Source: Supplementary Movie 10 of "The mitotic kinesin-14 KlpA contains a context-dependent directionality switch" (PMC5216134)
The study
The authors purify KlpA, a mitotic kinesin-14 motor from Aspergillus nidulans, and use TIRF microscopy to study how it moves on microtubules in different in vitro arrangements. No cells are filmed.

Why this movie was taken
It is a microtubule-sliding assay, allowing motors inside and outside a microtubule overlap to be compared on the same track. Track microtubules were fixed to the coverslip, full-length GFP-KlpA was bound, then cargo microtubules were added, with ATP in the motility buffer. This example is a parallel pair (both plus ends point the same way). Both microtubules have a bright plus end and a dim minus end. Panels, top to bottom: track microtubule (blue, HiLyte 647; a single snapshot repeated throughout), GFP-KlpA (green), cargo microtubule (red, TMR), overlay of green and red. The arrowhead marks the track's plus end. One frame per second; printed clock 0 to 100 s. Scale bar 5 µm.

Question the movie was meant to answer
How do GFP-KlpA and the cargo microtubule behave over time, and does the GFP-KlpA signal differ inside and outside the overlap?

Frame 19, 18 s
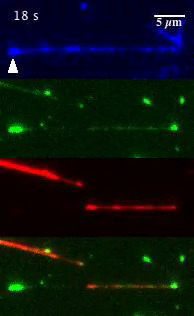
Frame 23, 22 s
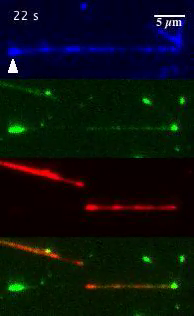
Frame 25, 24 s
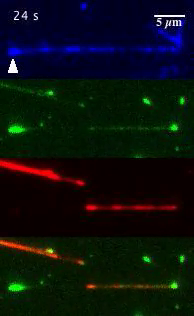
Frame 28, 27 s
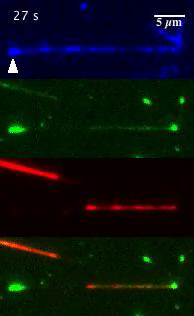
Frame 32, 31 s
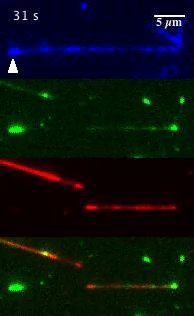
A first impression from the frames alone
A KlpA cluster parked at a newcomer microtubule's end starts moving away from the bundle's free tip once that end folds into the bundle. Seen: a compact KlpA cluster arrives with extra tubulin at 17 s. It stays at the visible shoulder until 23 s, creeps about 0.8 µm toward the free tip with the shoulder by 26 s, and disappears at 27 s. At 28 s it is back, in line with the bundle, and from then on it moves steadily away from the tip at about 0.2-0.3 µm/s, leaving the tubulin end behind. Known: KlpA has different directional preferences on single microtubules and in parallel overlaps. Inference: motors held at a splayed, effectively single end (possibly a plus end) may have switched to overlap-type motion when that end zippered onto a partner. That would be one motor group changing behaviour in real time with its geometry, on a bundle the movie was not made to study. Polarity is unmarked, and the cluster is lost for one frame, so its identity across the switch is not certain.

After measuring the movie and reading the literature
Parked motor cluster runs inward after end zippers
In one event, a bright cluster of KlpA motors sat at the loose end of a microtubule for nine seconds, and within two seconds of that end lying down on a bundle it began running back along the bundle at about 0.24 micrometres per second; why it left is not shown.

What cannot be tested comes first: this is one event in one movie, microtubule polarity is not established, and no other opened movie (0 of 4) supplied a comparable zippering. Cause is therefore inferred.

KlpA walks toward the plus end on a lone microtubule but toward the minus end when it bridges two. The source paper shows this with separate motor populations in fixed geometry. A neighbouring bundle in Movie 10 shows one motor group before and after its surroundings change.

A newcomer microtubule joins the bundle at 17 s with a compact KlpA patch on its end. The patch sits 0.4-0.5 µm off the bundle axis until 26 s, still at first, then moving 0.8 µm tipward with the end. At 27 s patch and shoulder are missing for one frame while fixed spots are unchanged, which fits the end swinging out of the illuminated layer. At 28 s a patch of the same brightness is on the axis, within 1 px of its last position. It then runs inward at 0.24 µm/s, covering nearly 8 µm by 67 s. Extra newcomer tubulin stays at 42-48 px, though the end itself may have receded by up to about 1 µm. The observation is confirmed.

The interpretation is partly supported. The start coincides with zippering. The direction matches KlpA already streaming inward on the bundle, though that rests on 17 frames and is not significant after 70 s. The speed resembles the minus-directed flux in the marked parallel overlap of the same movie. Two of two ends that stayed unzippered kept their KlpA.

Several results speak against a firm claim. The patch was parked, so no reversal of stepping was seen. Bright compact particles move minus-ward without any overlap in Movie 3 at 0.08 µm/s and in Movie 9, by eye, at about 0.2 µm/s behind the cargo. An aggregate that hopped onto the bundle is thus a serious rival; only the patch's spreading, which is not monotonic, and the timing argue against it. Ordinary plus-directed walking on an opposite-polarity bundle microtubule also fits the speed.

The paper neither mentions nor plots this event. The nearest live analogue I opened is dynein reversing at an antiparallel overlap. What remains new is a single instance of the paper's own rule apparently acting on one motor group in real time. The decisive test is separately polarity-marked newcomer and bundle microtubules over many zippering events, with tail-less KlpA as control.

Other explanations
1. Ordinary minus-walking aggregate that stepped from the end onto the bundle, about 30%. For: the paper describes bright minus-directed aggregates on SINGLE microtubules. Movie 3: one, 0.08 µm/s. Movie 9: a compact spot trails the cargo's rear end outside the overlap, its gap growing from roughly 1.2 to 2.6 µm, at about 0.2 µm/s (read by eye from checks, not fitted). So speed does not exclude an aggregate. Against: both examples stay compact (Movie 3 width 5-6 px), whereas this patch spreads, though not monotonically. It also does not explain why the run starts at zippering.
2. Transfer to a bundle microtubule of opposite polarity, ordinary plus-directed walking, about 15%. For: speed fits; bundle polarity unknown; the pre-arrival inward flux would fit too. Against: bright GFP-bearing end at the free tip.
3. A new patch at 28 s, about 8%. Against: same brightness, within 1 px of the last position.
4. Riding the newcomer's receding end or an unseen microtubule, about 5%. For: red beyond 49 px falls. Against: newcomer red remains at 42-48 px and the patch spreads.
5. Focus, drift, bleaching or splice, about 2%. Against: fixed spot, background and cargo steady.

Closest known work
Nearest: PMC5216134 (source, opened): same motor and same two behaviours, in separate populations at fixed geometry. Left as new: one motor group followed through a geometry change, n = 1, polarity inferred.
PMC11055046 (passages opened): models KlpA moving plus on single microtubules and minus in parallel overlap; no real-time transition in the passages read.
PMC3762337 (passages opened): single dynein molecules pause and often reverse on meeting an antiparallel overlap; a live response too, but a different motor, a pre-formed overlap and the motor walks in.
PMC8232732 (passages opened): review of kinesin-5 Cin8 direction switching with clustering; different family, opposite sense.
PMC6037785 (passages opened): HSET-tubulin clusters walk to minus ends; the cluster rival in a related motor.
PMC5992172 and PMC9474454 (abstracts only): kinesin-14 tail anchorage and attachment point affect speed and direction. Wang et al. 2018 on KlpA's stalk was seen only as cited in PMC11055046.

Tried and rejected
Locating the newcomer's end after zippering from red differences: rejected, the edges look like compression-block boundaries. Using the 90-98 s fork as proof that the newcomer end stayed put: rejected, the long thin microtubule appears to be what separates there. Speed as an argument against an aggregate: withdrawn after comparing Movie 9. My first reading that the Movie 9 spot travels with its cargo: corrected, it trails with a growing gap. Bundle flux after 70 s: not significant (z 1.2). The second velocity estimator peaked at 0 for the track outside overlap because of static spots, so left-right asymmetry was used for direction. Eight searches found no real-time zippering switch; non-open papers could not be checked.

